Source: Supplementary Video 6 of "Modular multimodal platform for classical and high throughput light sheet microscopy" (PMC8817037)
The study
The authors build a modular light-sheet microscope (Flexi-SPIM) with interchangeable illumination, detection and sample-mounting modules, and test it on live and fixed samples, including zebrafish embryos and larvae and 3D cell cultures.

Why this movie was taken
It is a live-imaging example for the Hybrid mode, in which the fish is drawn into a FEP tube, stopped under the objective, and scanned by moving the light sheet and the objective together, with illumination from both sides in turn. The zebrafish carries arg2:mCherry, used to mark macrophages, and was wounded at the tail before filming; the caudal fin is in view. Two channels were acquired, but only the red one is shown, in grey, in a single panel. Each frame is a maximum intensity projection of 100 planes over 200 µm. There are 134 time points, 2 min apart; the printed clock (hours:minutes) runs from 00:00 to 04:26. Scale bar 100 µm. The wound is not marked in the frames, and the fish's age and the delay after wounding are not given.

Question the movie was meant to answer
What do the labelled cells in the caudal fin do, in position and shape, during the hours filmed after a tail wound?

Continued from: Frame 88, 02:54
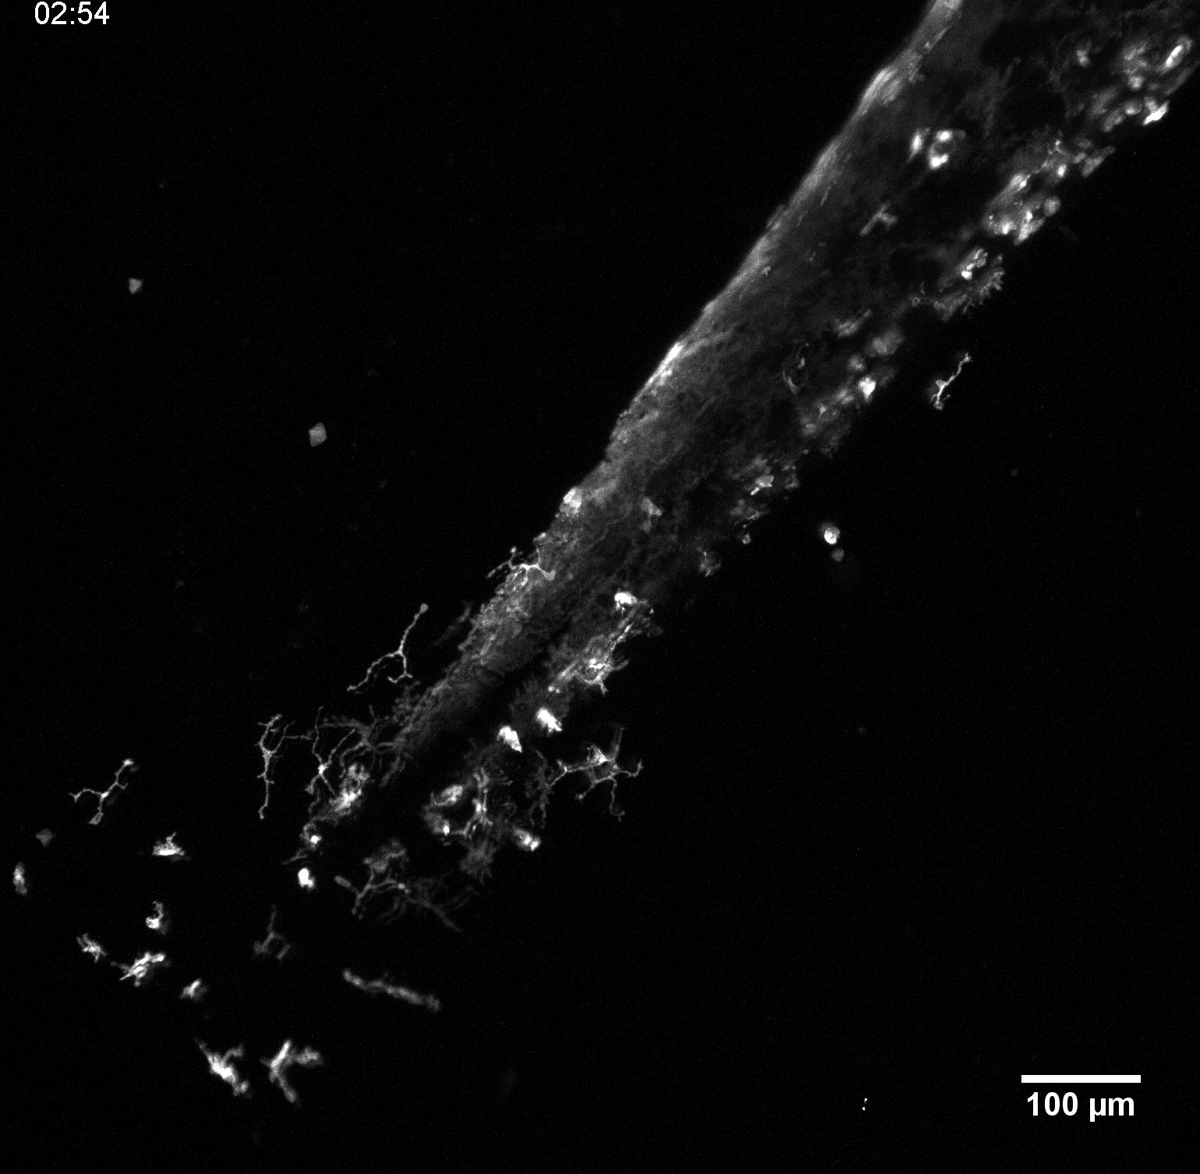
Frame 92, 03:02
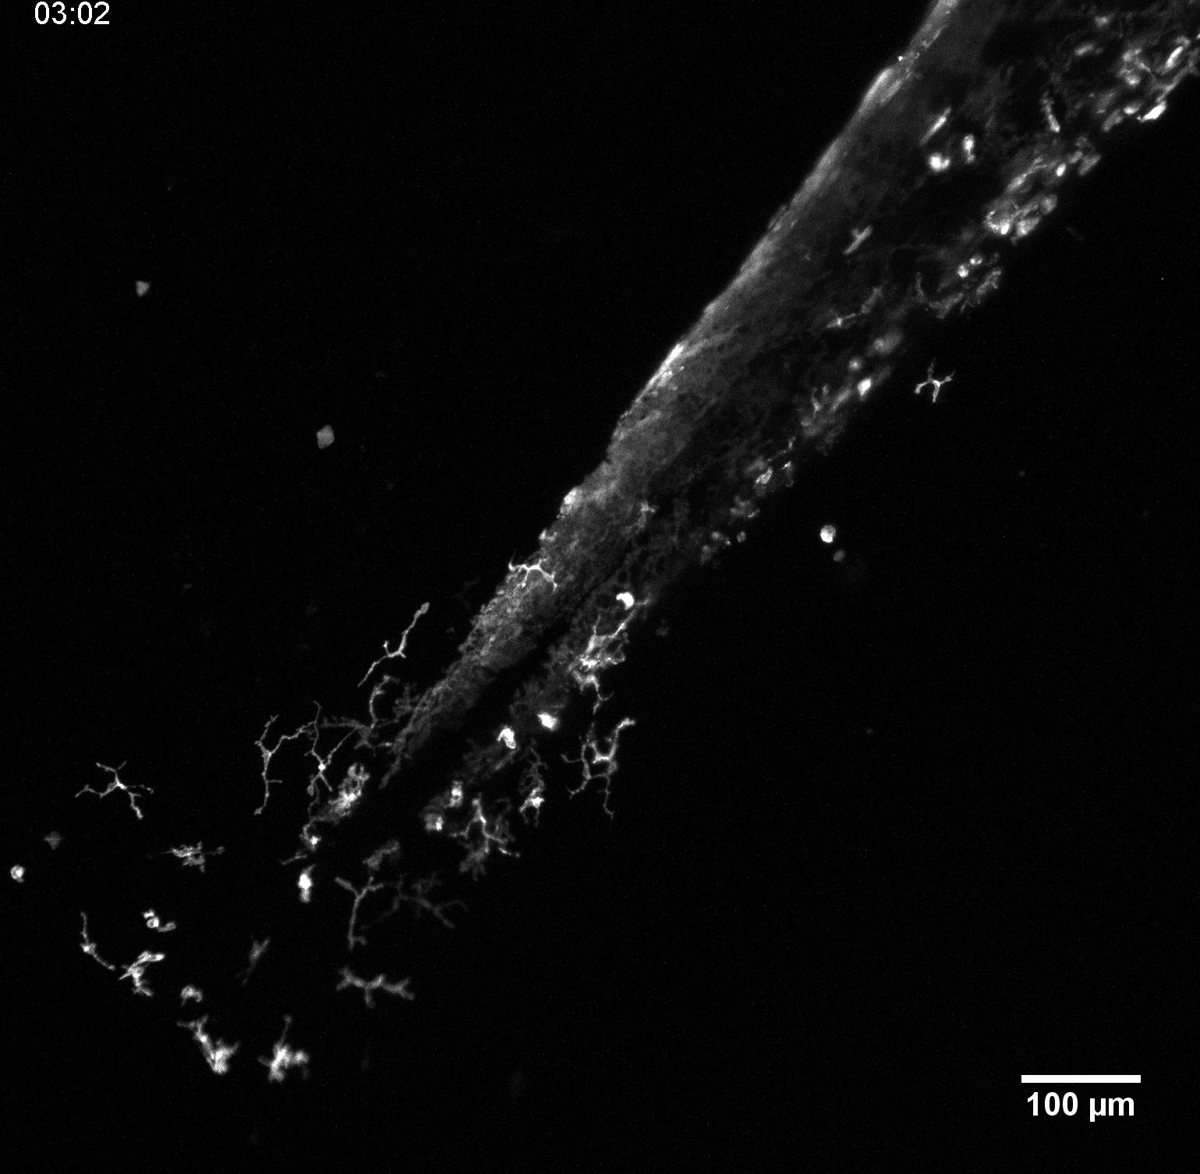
Macrophages keep swapping long, polarised shapes for branched ones, so elongation does not commit them to migrate. The rod-shaped cell ventral to the margin row pulls in its ventral end by about 20 µm and regrows side arms from 02:58, while its opposite end barely advances; the crawl its shape suggested has not followed. Headward of it, a dim branched macrophage lengthens an arm about 25 µm toward it without touching, probably by actin-driven probing.

The row stays near the presumed wound. One dorsal cell stretches to about 50 µm, the two-pronged cell shortens its prongs, and the long ventral cell shifts its body about 15–20 µm dorsally. Just inside, a compact cell spreads fine processes and shifts headward, again against uniform recruitment.

Beside the ventral trunk, the star-shaped macrophage withdraws its arm from the cluster and realigns. A nearby compact body spreads within 2 minutes; a branched body brightens about 35 µm headward by 03:02, perhaps the same cell. The trunk ring resolves into two bodies plus a slender one, further favouring overlapping cells over a vacuole.

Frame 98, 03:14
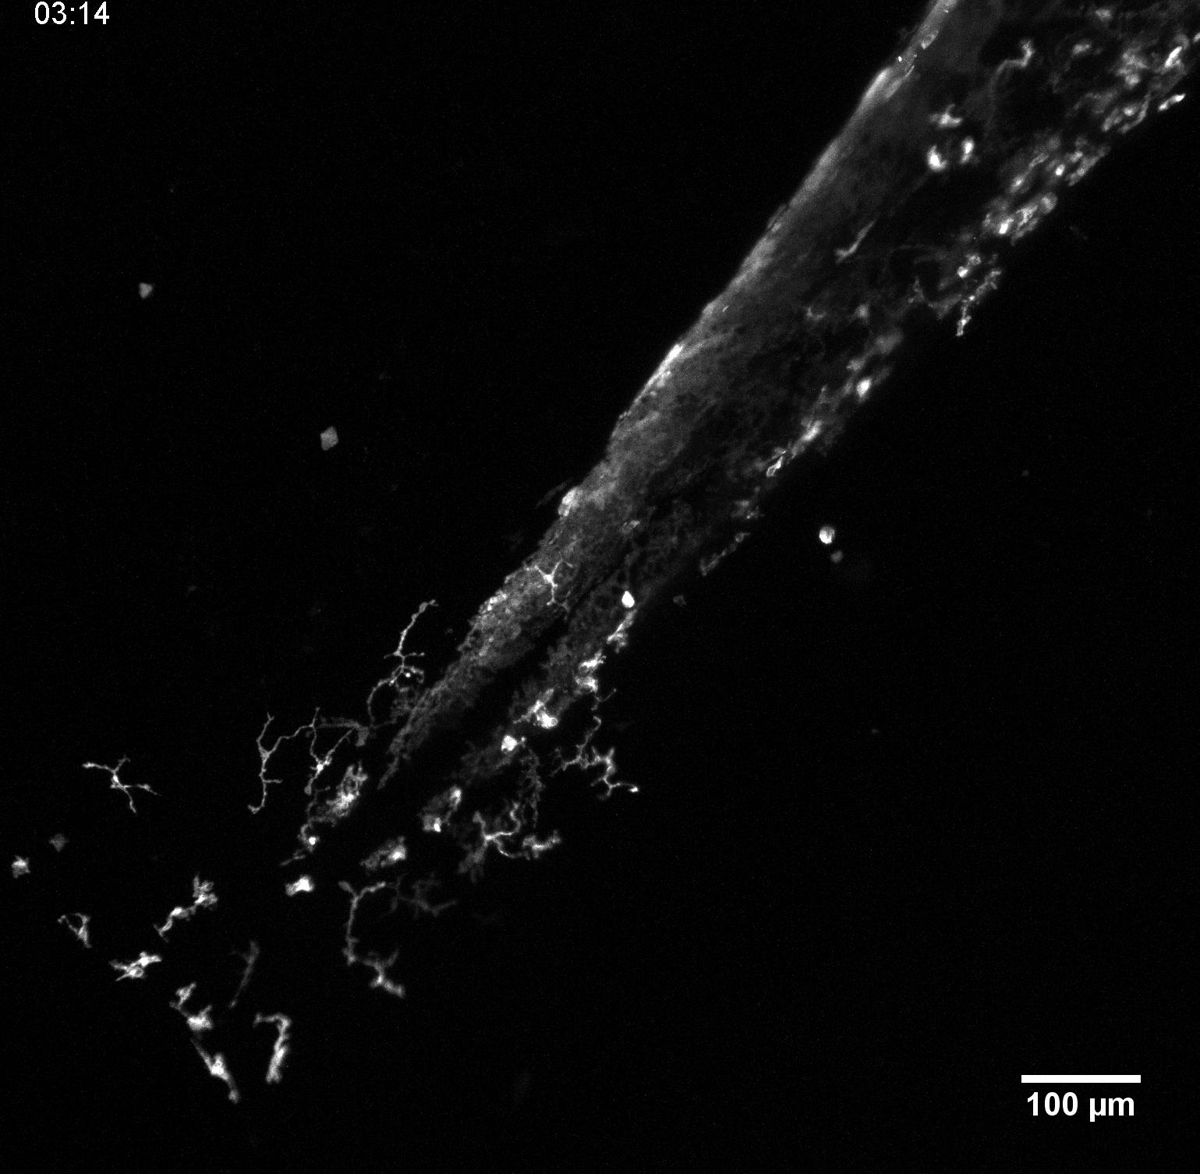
Macrophages now meet neighbours by moving their bodies as well as extending arms. Ventral to the margin row, the former rod-shaped cell contracts by 03:06, then protrudes toward the dim branched macrophage until their signals join at 03:12, the touch missing at 03:02. Just inside the margin, a branched cell shifts about 30 µm, mainly ventrally, to meet a compact cell elongating toward it. Both could still be overlap in projection.

In the row, the two-pronged cell at the ventral end, compact after shortening its prongs, elongates headward by 03:04 and later hooks its front. The long ventral signal resolves into two bodies by 03:08, so it was probably two overlapping macrophages, at least here. A faint compact cell moves just outside the row's ventral end from 03:04 to 03:10, turning as it goes and covering about 15 µm/min. It changes shape and direction, so it is a crawling cell, not shed debris, and its speed again suits a neutrophil.

Far headward, the star-shaped macrophage in the ventral fin elongates by 03:06 and crawls about 55 µm to the trunk edge, headward from the presumed wound, probably by actin-led protrusion. Patrol and local retention continue.

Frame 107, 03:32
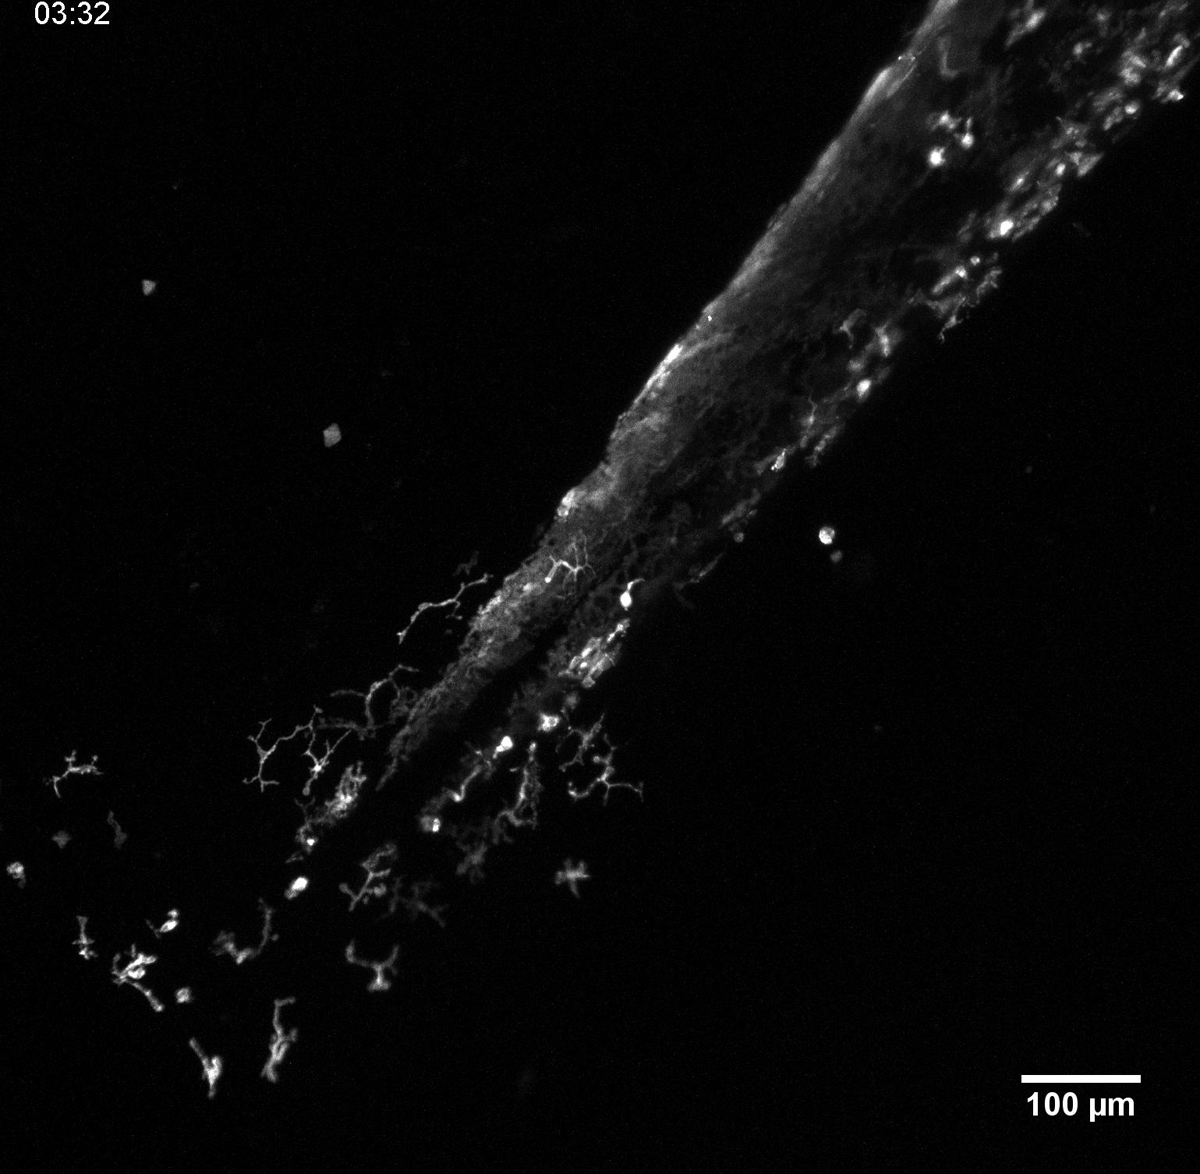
Macrophage contacts keep proving short-lived, and several cells part and crawl off in different directions. The former rod-shaped cell and its branched neighbour, joined at 03:12, are separate by 03:20 and both re-branch, fitting a brief touch or overlap rather than fusion. Beside the ventral trunk, a macrophage leaves the branched cluster by 03:20, moves about 40 µm into the ventral fin and spreads arms again. Dorsal to the trunk, a long branched signal breaks in two by 03:24; one part shifts headward along the trunk while the other curls in place, so it was probably two cells.

Just inside the margin, a pair of macrophages splits by 03:20: one stays compact, the other crawls about 50 µm ventrally, parallel to the margin, by 03:24 and meets the dim rod there. In the row, a ventral cell stretches dorsally by 03:24, then pulls in its rear to end beside its neighbour, probably by actomyosin contraction. Such movement along the margin fits local retention without fixed posts.

A faint, fast cell runs along the row instead, from its ventral half at 03:16 to beyond its dorsal end by 03:22, about 130 µm at over 20 µm/min, and then wanders in the dorsal fin. It passes the retained macrophages without stopping, so the margin does not hold every labelled cell.

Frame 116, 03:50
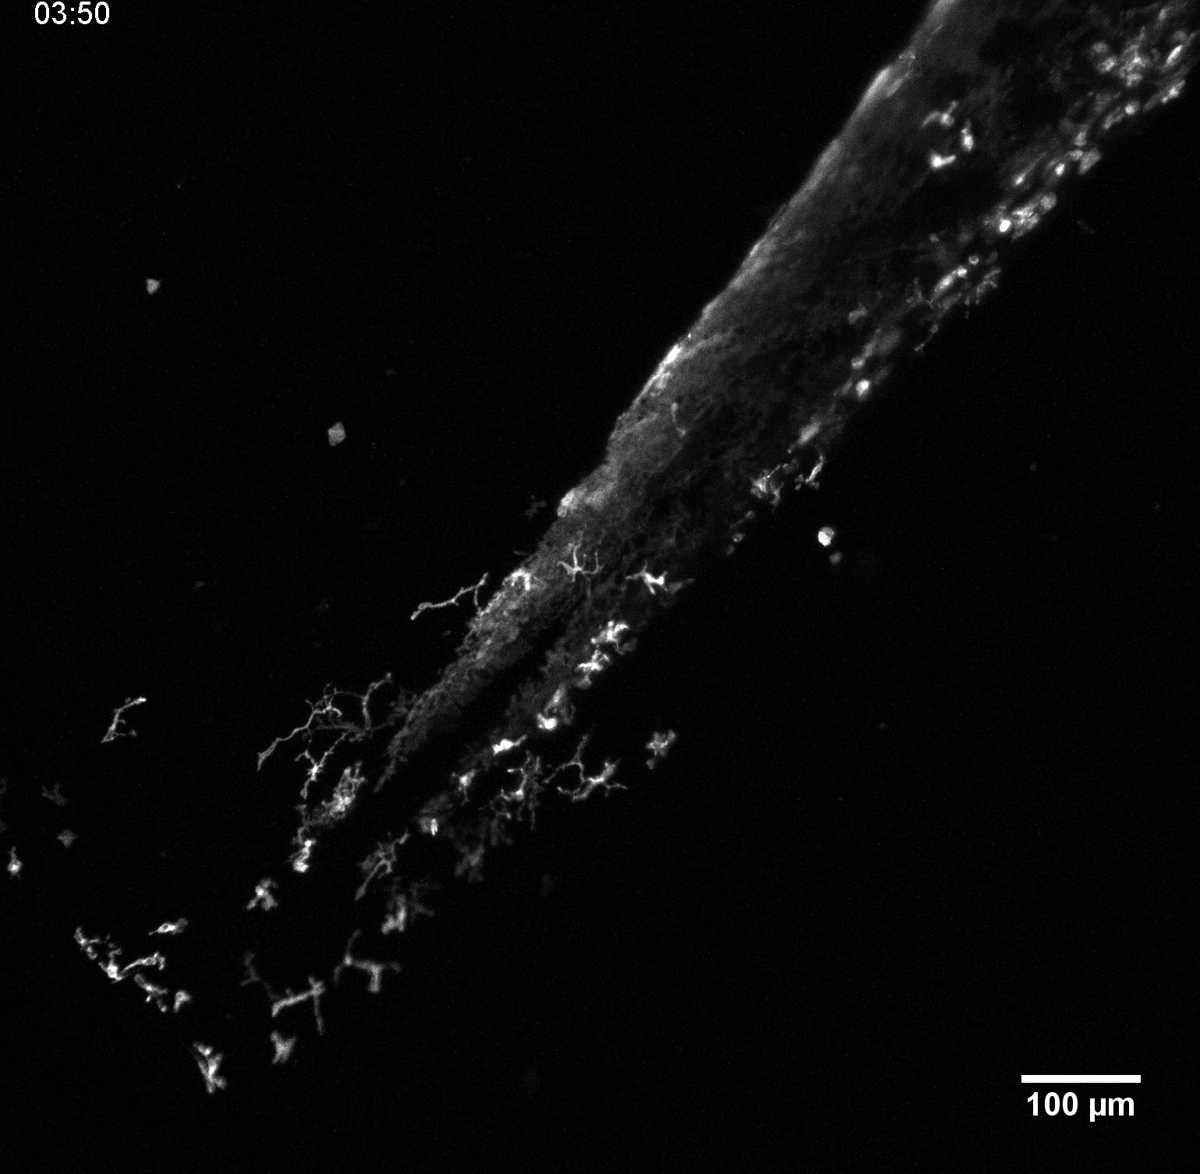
Headward movement is now the clearest pattern: several macrophages move away from the presumed wound while its margin row remains. Ventral to the row, one macrophage pushes out a long, thin front by 03:38 and branches it by 03:44; by 03:50 a compact body is left separate behind it. These are probably the compact and two-pronged cells whose signals joined by 01:02, one now crawling off, though a shed fragment is possible. Near the row's dorsal end, a branched cell becomes slender and shifts about 55 µm headward.

In the ventral fin, a spread macrophage reaches the star-shaped cell by about 03:36; a similar body stays visible along it and parts from its headward side by 03:50. If it is the same cell, it travelled about 140 µm, at nearly 8 µm/min, the fastest sustained crawl so far by a bright cell, though slower than the faint, fast ones.

Along the trunk, a compact cell regrows arms by 03:36, so rounding can reverse. Margin neighbours join into a chain, so departures and retention continue together.

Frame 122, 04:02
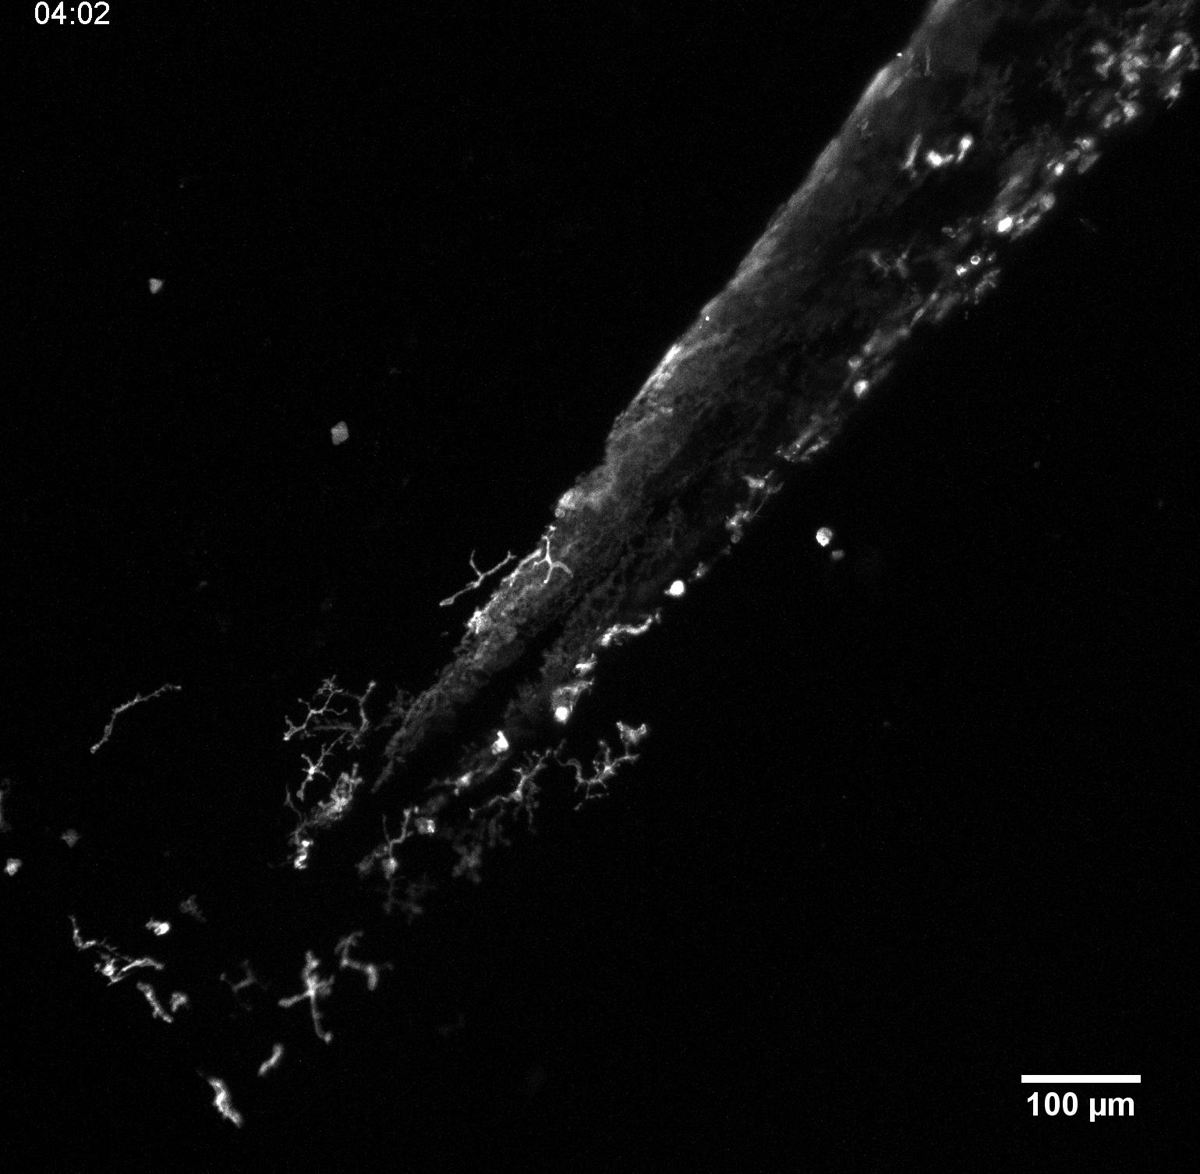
Macrophage traffic turns along and across the fin again, so the headward trend at 03:50 was short-lived. Just inside the margin, a compact macrophage crawls about 60 µm ventrally, parallel to the presumed wound, at about 6 µm/min, and by 04:00 its signal joins that of the macrophage that had crawled off by 03:50. Such steady travel beside the margin fits local search more than attraction into it. A neighbour headward shifts about 40 µm toward the trunk and joins a branched cell.

In the row, the ventral-most macrophage elongates and slides about 30 µm ventrally. A faint, fast cell comes from the dorsal fin, covers about 150 µm in 8 minutes, passes the dorsal compact cell and lies beside it by 04:00; this arrival, rather than an overlapping neighbour parting, explains the dim body there.

In the dorsal fin, the slender macrophage lengthens to about 90 µm, mostly headward, without pulling in its rear: protrusion is outrunning contraction. Beside the ventral trunk, an armed cell rounds up by 03:56 and stays round, while the proposed fast crawler of the ventral fin runs about 40 µm farther headward by 03:56, then reverses about as far and rejoins the star-shaped cell.

